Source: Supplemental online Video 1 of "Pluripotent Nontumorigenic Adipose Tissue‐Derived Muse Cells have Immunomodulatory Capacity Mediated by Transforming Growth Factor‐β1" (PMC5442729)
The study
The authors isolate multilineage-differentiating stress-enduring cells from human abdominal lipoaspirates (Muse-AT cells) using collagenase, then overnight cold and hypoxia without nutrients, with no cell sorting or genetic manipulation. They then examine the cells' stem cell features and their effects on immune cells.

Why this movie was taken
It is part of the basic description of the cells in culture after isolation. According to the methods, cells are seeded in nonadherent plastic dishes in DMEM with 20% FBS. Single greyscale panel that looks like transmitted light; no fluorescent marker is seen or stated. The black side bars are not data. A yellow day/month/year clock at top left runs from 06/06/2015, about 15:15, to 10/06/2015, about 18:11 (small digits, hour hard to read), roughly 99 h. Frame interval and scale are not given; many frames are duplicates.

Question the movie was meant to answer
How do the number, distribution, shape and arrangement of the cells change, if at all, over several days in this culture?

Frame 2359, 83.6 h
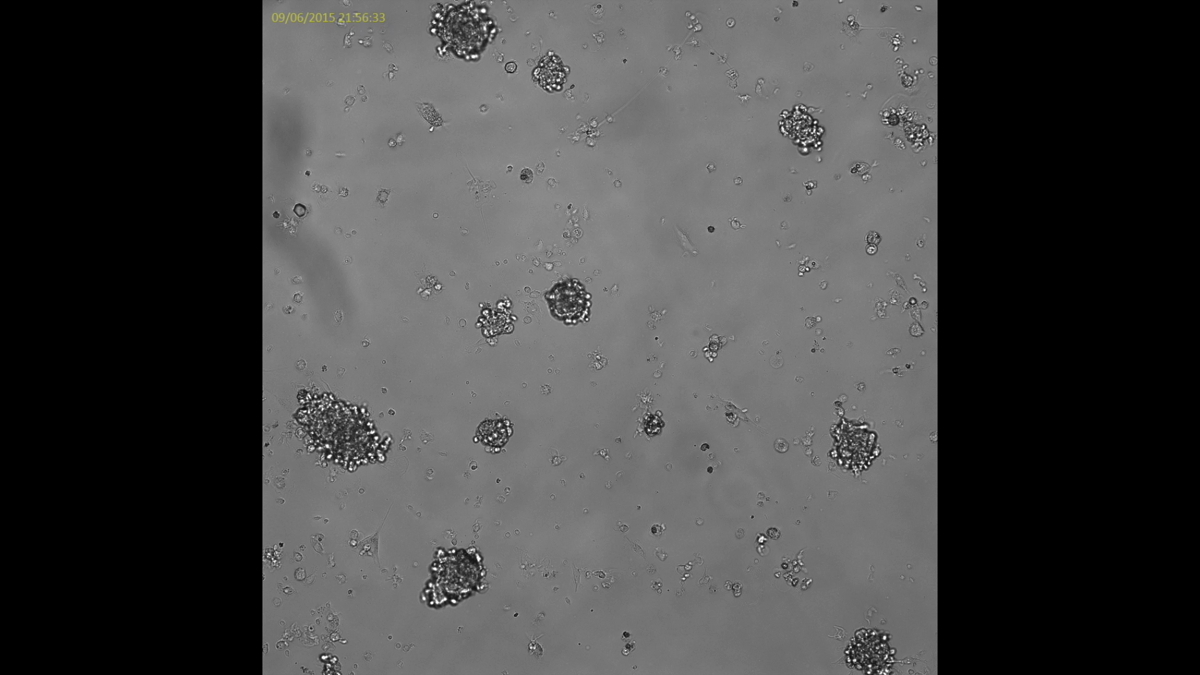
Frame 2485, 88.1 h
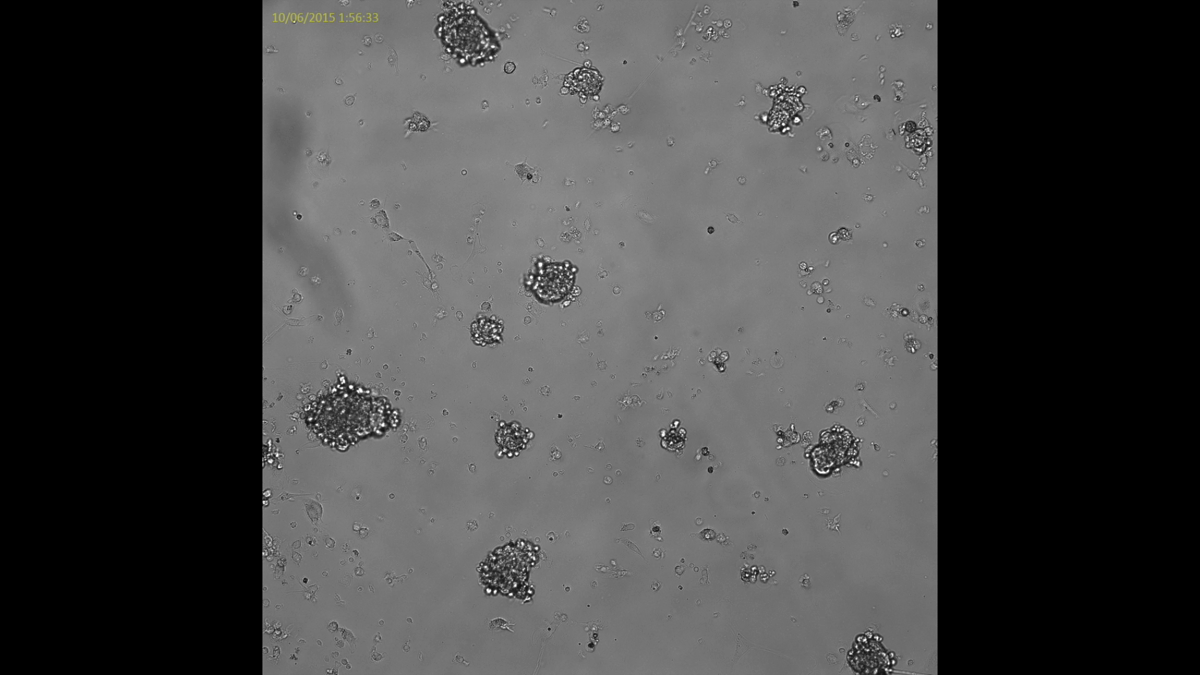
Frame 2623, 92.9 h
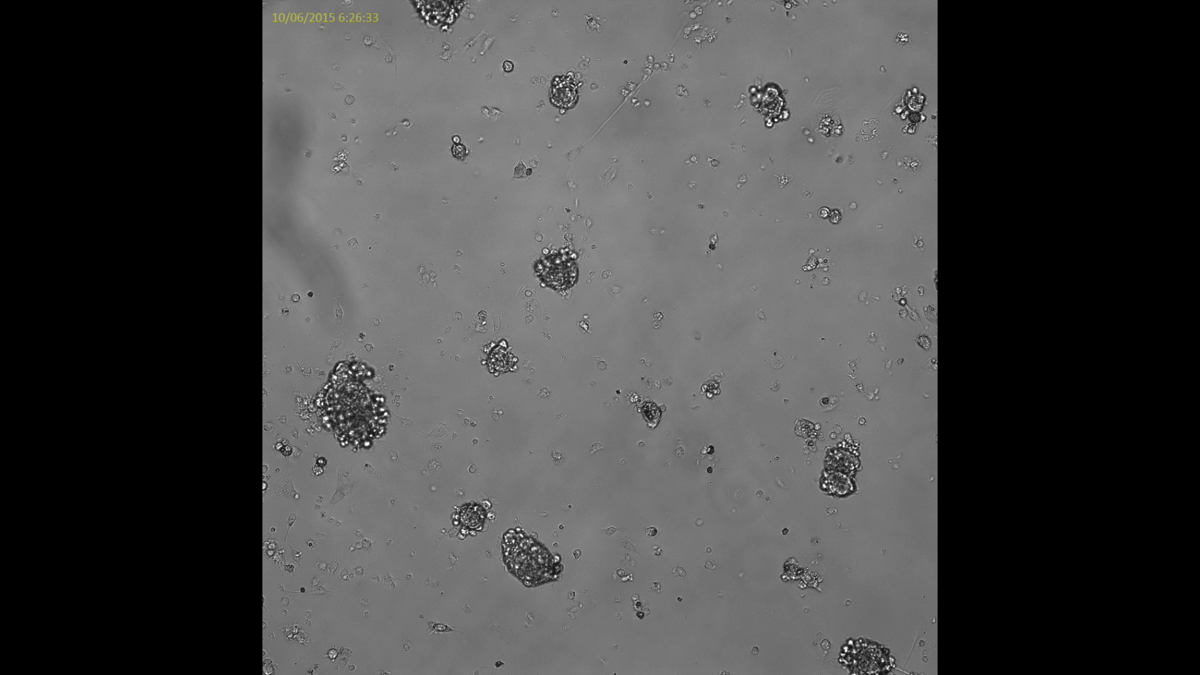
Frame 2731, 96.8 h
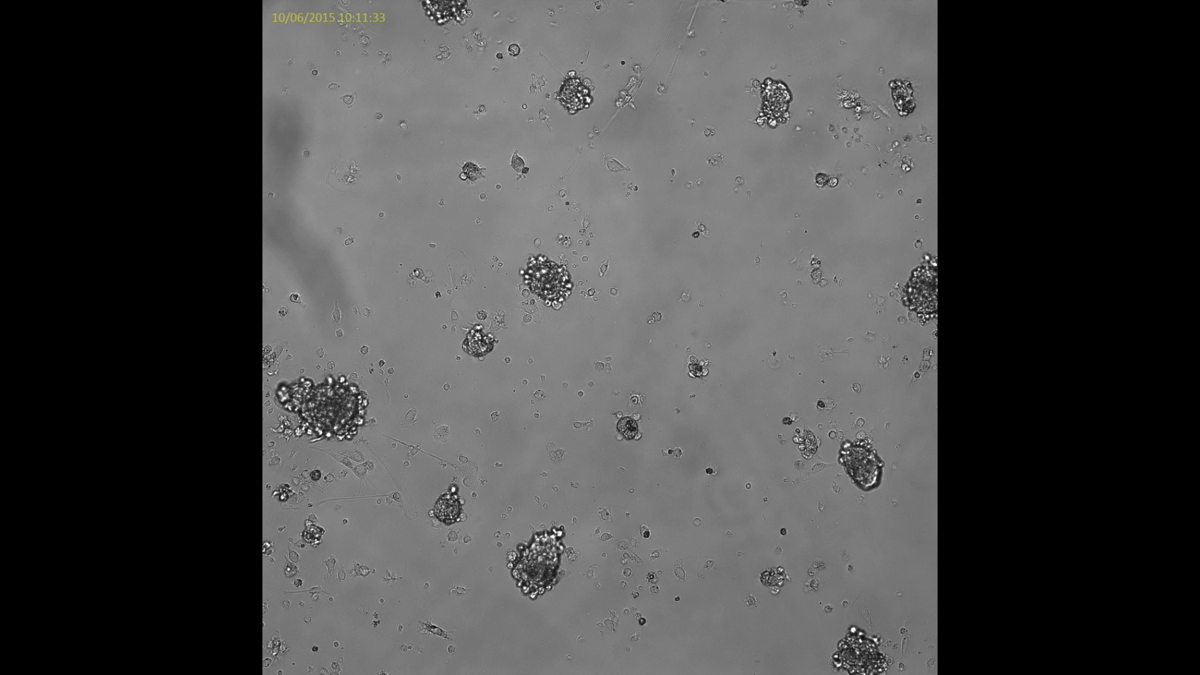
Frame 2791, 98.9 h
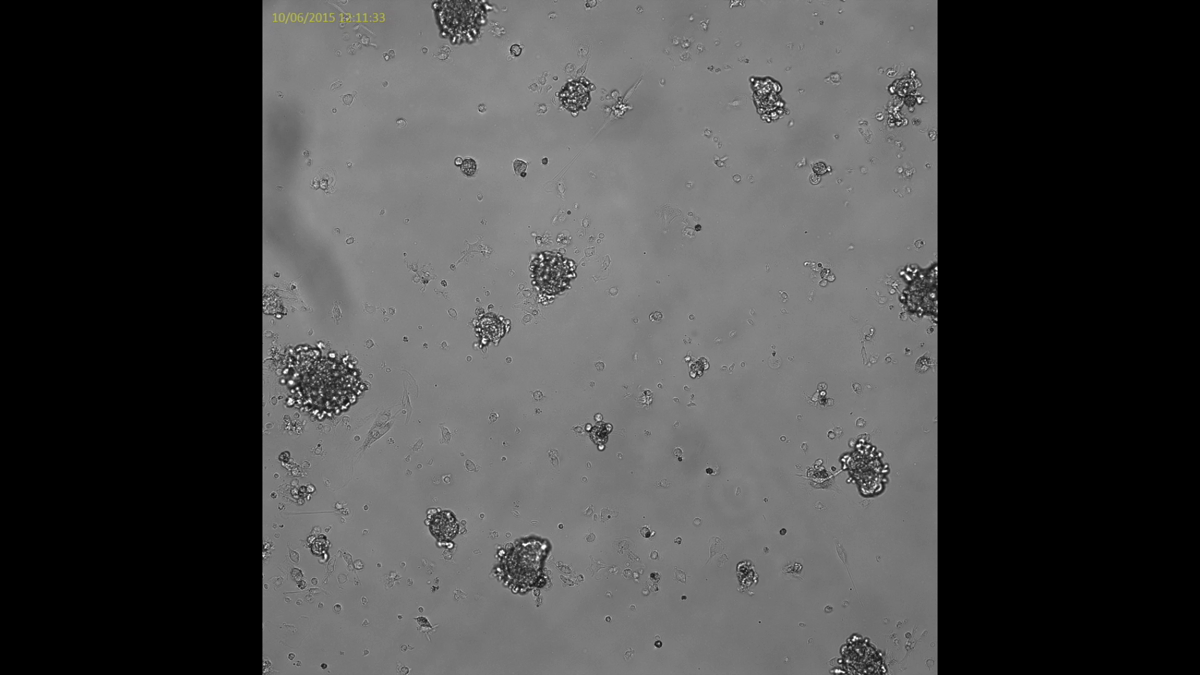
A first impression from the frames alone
A stretched cell process links a cluster to an anchored cell, then the cluster jumps back to it. Seen in frames (notes): from clock 87.4 to 89 h the process more than doubles in length while the attached cell stays put. Within one 15 min interval, near 90 h, the cluster moves about 1.4 of its own widths to that cell and the link is gone. Inference: elastic energy or active contraction stored in a tether can relocate a whole multicellular cluster, so a few cells that grip the plastic could drive assembly. This is unexpected for a dish chosen as nonadherent. The force itself is not resolved, and the cluster had first moved away, so something else was pulling or carrying it.

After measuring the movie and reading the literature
A tethered cluster jumps back toward its anchor
In a dish meant to stop cells sticking, one ball of human fat-derived cells wanders off while joined to a stuck cell by a lengthening strand, then within 15 minutes jumps about one body-width back toward that cell; a second, looser example is seen in the same movie.

Not testable here: the force, whether the link broke before or after the move, and elastic recoil versus active contraction. Images are 15 minutes apart and there is no second movie or perturbation.

The paper describes floating clusters on nonadherent plastic, yet spindle-shaped cells visibly grip the dish late in the movie. The reported event is real. From about frame 2576 the small central cluster moves off its resting place, uncovering attached cells. One stays joined to it by a fine process in eleven consecutive images. The process lengthens from 14-19 px to 44 px while the attached cell stays within 1 px, then shortens to 33 px over 75 minutes. Between 9:11 and 9:26 the cluster moves 46 px, 1.0 to 1.3 diameters, and comes to rest beside that cell, about 7 px from where it had sat earlier. The long process is gone.

The field does not shift, seven other clusters move 3-11 px in mixed directions, and a weak particle test finds no shared displacement. Ten of 4,045 linked steps are larger for their size. All ten were inspected: eight are link errors or early regrouping, one is a second case with a stretched cell, and one is a smaller real move with no visible tether. In the second case a cluster moves 46 px to the tip of a stretched cell while 12 others move at most 15 px.

The best reading is a trailing link that pulls the cluster back when its other hold fails (about 0.65). The count is 2 of 3 tethered clusters, chosen partly because they jumped. Evidence against: the jump is 20 degrees off the tether line; the second cluster overshoots the tip by another 22 px step and its cell was not fixed; the largest cluster moved away from its anchor and lost its tether without clear recoil; and untethered moves of about 30-37 px occur. Independent crawling remains the main rival (about 0.22). The claim that a few gripping cells drive assembly is unsupported: neither jump merged two clusters.

The passages and Figure 1 of the source paper do not mention it. The nearest opened paper shows a single elongate melanoma cell drawing aggregates together in gel (PMC5338862; also PMC4366230); stretch and recoil is known for single cells on fibres (PMC6414652). What is left as new is the setting and the left-behind origin of the link.

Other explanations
1. Independent crawling or rolling back, tether slack or incidental (about 0.22). For: untethered moves of about 30-37 px occur; the second case overshoots its tip. Against: 46 px is nearly three times this cluster's next-largest late step, and the tether was straight and shortening beforehand.

2. Pull by another, unseen attachment, such as the two round cells where the cluster lands (about 0.08). For: the 20 degree offset lies to that side. Against: no second strand is visible.

3. Medium flow, vibration or stage movement (about 0.04). For: free particles cannot be followed at 15 min. Against: zero field shift, neighbours moving 3-11 px in mixed directions.

4. Link error or splice artefact (<0.01). Against: one cluster of this size locally and a clock that advances 15 min without a gap.

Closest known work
Nearest: PMC5338862 (passages opened): melanoma in 3D Matrigel; a single elongate cell attached to two aggregates contracts and draws the smaller into the larger. Same: one stretched cell moves a whole aggregate. Differs: tumour cells, gel, active reaching, aggregate to aggregate, over hours.

PMC4366230 (passages opened): 'facilitator' and 'probe' cells form cables that contract and pull aggregates together; probes not seen in its non-tumour controls.

PMC6414652 (passages opened): 'slingshot' migration; single cells stretch matrix fibres and recoil when an adhesion fails. Same logic; differs in that the matrix is the spring and single cells move.

PMC6590889 (passages opened): fibroblasts as scaffolds for tumour aggregate coalescence.

Abstracts only: PMC8074759 (protrusions between floating A549 cells), PMC7787963 (fibroblast aggregation and motility), PMC3673968 (earlier adipose Muse isolation).

Left as new: the setting (primary non-tumour cells, nominally nonadherent plastic) and the trailing, left-behind origin of the link.

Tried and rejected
- Particle-flow test by cross-correlation of mobile objects: no common displacement at the jump (local r 0.018, map sd 0.013), but weak, because loose cells cannot be followed over 15 min.
- Tether darkness as a proxy for thickening: the apparent rise was contaminated by a round cell beside the tether and vanished with a line fit; dropped.
- First path tracing gave poor straightness (rms up to 4.4 px), from the faint line and that adjacent cell; replaced by a straight-line fit, which by design looks near a line.
- Automated ridge search for tethers: 193 hits, mostly not verified as tethers. Six inspected groups gave no further clear stretch-and-jump. The 1006 case came from the step ranking, which selects for large jumps, so the 2-of-3 count is biased upward.
- Frame 1846 move: real, no tether seen; counts against.
- Frame 1951 link (45 px): the large cluster moves away from its anchor, about 22 px by eye; the rest is probably mask change.

